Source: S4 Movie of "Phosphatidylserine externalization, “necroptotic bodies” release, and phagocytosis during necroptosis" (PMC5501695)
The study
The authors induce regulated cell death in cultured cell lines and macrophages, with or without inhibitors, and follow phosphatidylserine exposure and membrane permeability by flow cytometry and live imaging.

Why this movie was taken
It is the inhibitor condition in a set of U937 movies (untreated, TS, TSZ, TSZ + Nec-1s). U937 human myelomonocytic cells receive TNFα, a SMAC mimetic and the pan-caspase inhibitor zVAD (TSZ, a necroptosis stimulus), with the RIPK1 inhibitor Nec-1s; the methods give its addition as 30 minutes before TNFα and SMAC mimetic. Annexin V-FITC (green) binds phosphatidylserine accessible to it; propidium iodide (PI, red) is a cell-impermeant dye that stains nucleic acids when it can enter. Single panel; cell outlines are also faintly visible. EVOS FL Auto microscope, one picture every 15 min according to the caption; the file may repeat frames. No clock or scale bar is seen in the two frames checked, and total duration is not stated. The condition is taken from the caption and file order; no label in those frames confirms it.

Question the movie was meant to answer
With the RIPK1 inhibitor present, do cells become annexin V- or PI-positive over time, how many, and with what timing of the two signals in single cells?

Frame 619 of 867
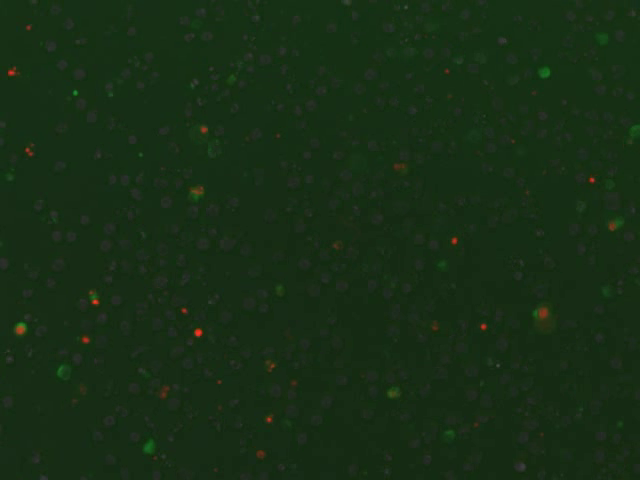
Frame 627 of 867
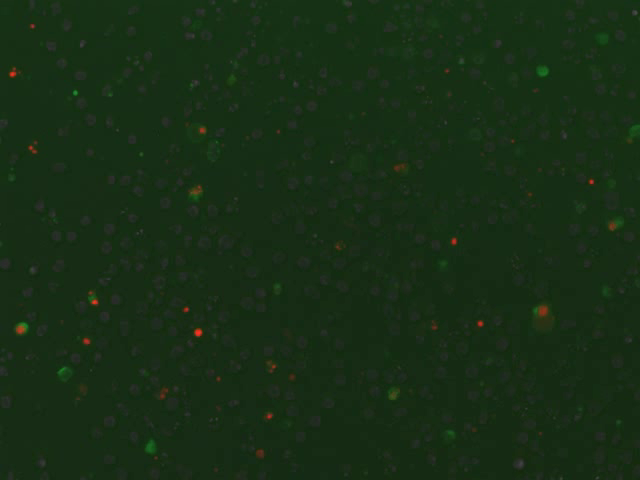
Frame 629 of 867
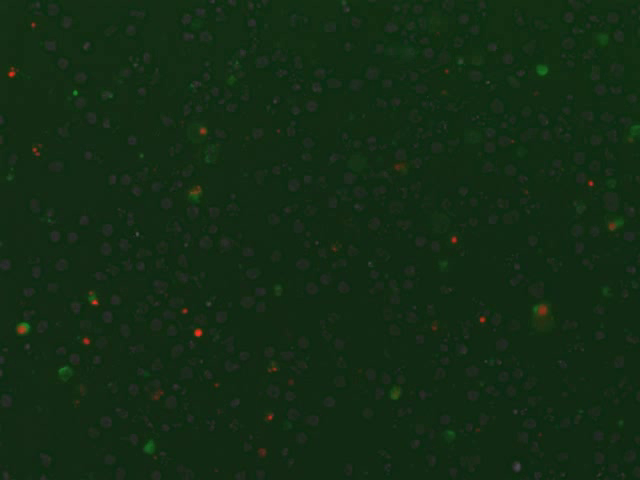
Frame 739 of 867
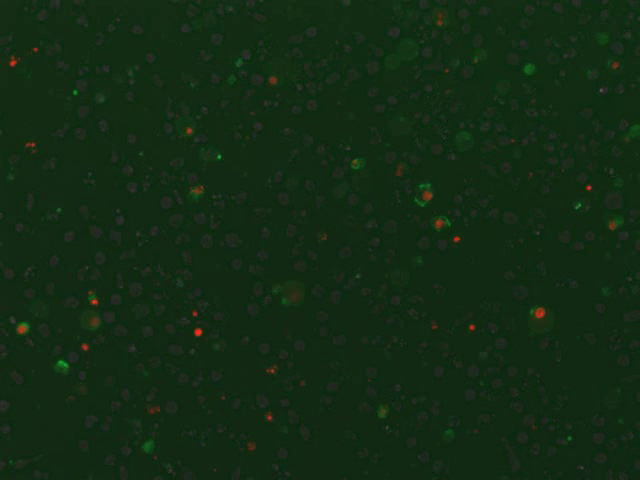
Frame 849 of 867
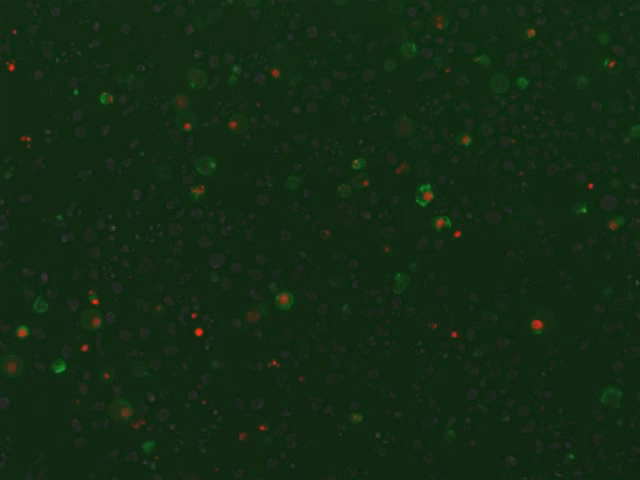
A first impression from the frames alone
One cell may expose phosphatidylserine for about 11 hours before its barrier fails. Seen: a broad, faint annexin V disc without obvious PI lies at nearly the same place relative to its neighbours in frames 570, 627, 629, 644, 693, 718, 739, 743 and 768. At about 792 it shows weak PI, and by 817 it is a tight PI core with an annexin V crescent. If it is one cell, the lead is about 44 pictures (roughly 11 h at the caption's 15 min). My earlier note gave only 'over two hours', while the first cell to die had a lead of one picture. Inference: exposure does not commit a cell to prompt lysis. The cell may hold a sublytic state, for example MLKL damage balanced by ESCRT-III repair, and then fail. This connects the cells that never admit PI with those that lyse. Weakness: the disc is very faint near frames 594-619, so its identity across that gap is not certain.

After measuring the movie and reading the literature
One long annexin-to-dye lag, probably not 11 hours
In the inhibitor well, 1 of 16 late-dying cells checked by eye showed annexin V for about 39-46 pictures before its membrane let dye in; the paper's own labelled stills suggest that is one to two and a half hours rather than eleven, and untreated cells can do it too.

The cell is real, and it is an outlier. In the well given TNF, SMAC mimetic, zVAD and Nec-1s, a faint annexin V disc appears near x 471, y 133 at about frame 563-571, drifts with its neighbours, brightens and broadens. Tracking it through every unique picture gives no step above 3.2 px from frame 563. Annexin climbs from noise to about 10 grey levels while the PI index stays near baseline until about 787, then rises sharply at 791-807. The lag is 39 pictures by threshold and about 46 by eye. The earliest part cannot be told from noise by measurement, and some of the early rise may be the cell coming into focus. Among 16 late PI events viewed in this movie, this is the only one so long; the others lead by about 1-20 pictures.

Eleven hours is not supported. No clock is in the file. Fig 1F prints stills labelled 1.5, 3 and 4.5 h that are rotated crops of S2 and S3. Five matched panels lie about 100 file frames, or 20 pictures, per labelled hour: near 3 minutes a picture, not 15. The TSZ wave of PI entry agrees. It takes 71 pictures to go from 46 to 233 positive objects, 18 h by the caption, whereas flow cytometry shows most U937 cells double-positive by 4.5-7 h. The lag is then one to two and a half hours. That the caption rather than the labels is wrong is inference, and the labels leave an unexplained offset of about 1.5 h.

The mechanism is untested. Nothing in the movie reports MLKL or ESCRT-III. This lag does exceed all 15 TSZ cells viewed, which would suit a slowed necroptosis. But three untreated cells, chosen because they were long, have leads of about 58 pictures or more, one of them an annexin-ringed cell that swells into the same kind of disc. Final PI and annexin counts in the Nec-1s well resemble untreated and fall far below TSZ, although the Nec-1s well started lower and so gained somewhat more. Background death is sufficient; leaky necroptosis is not excluded.

The biology is the paper's own subject: PS exposure before permeability (Figs 1, 2, S2), and annexin-single-positive cells 'not committed to die', some PI-negative hours after sorting (Fig 5E). Variable delays are described in HT29 cells (PMC7305196). What is left is one clean single-cell trace, and a warning that times taken from the caption of these U937 movies may be about five-fold too long.

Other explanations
1. Sublytic MLKL damage held by ESCRT-III: about 10%. For: this lag exceeds all 15 TSZ cells viewed. Against: RIPK1 inhibitor present, untreated cells match or exceed it, and the other 15 cells in its own well are shorter. Needed and not runnable here: pMLKL, CHMP4B or NSA readouts in the same cell. 
2. Two cells at one site: about 5%; no jump in the track, and only the stretch before about 600 leaves room. 
3. A cell already annexin-positive that settled into focus, so the onset date is partly optical: about 25%. For: almost no grey outline at 545-571, and its brightfield signal (R, B) rises with the green until about 653. Against: annexin excess doubles again afterwards while R and B stay flat. No focal series to test it. 
4. Late barrier leak before PI becomes visible: about 15%. The paper describes annexin+, amine-dye+, PI- cells (Fig 2, S2 Fig). No third dye in the movie. 
5. Exposure or display step: about 3%. The step at 629 comes after the disc is first seen; measured against local background. 
These are not mutually exclusive.

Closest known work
Nearest: PMC5501695 (source, opened in parts). Same: PS before PI, a non-committed annexin-single-positive state, some of it lasting hours (Fig 5E). Differs: populations, no single-cell lag under Nec-1s. Left as new: one tracked cell, and the clash between caption interval and figure labels. 
PMC7305196 (opened at passages). Same: time-lapse annexin V and death dye in TNF necroptosis; onset of death after membrane damage spreads to a neighbour is 'highly variable'. Differs: HT29 cells, no RIPK1 inhibitor in the passages read. 
PMC6551822 (opened at passages): authors' commentary, same claims. 
PMC9622947 (opened at passages): review stating that ESCRT-III delays MLKL-mediated death; no matching trace there. Gong et al. 2017 was seen only as a citation.

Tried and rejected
Automatic lag lists in four movies were not used to compare conditions. They find the target, but of the four main-movie events after frame 430 flagged at 39 pictures or more, only the target holds by eye; the other three (47, 137, 148) were spurious or a neighbour. Medians were 9 main, 18 untreated, 21 TSZ, 13 TS. 
My first version claimed long lags in 3 of 3 other movies; dense tracking and viewing leave only S1. 
In S3, most of the 14 random PI events show no clear annexin disc first (about 3 do, by 10-20 pictures), so annexin-first is not universal at this image quality. 
Picture count of 216 by raw difference counted codec refreshes; the correlation count gave 175, and 174 in S1 and S2. The S3 count of 123 is unreliable. 
Cell counts as a clock: main rises, S1 falls; dropped.

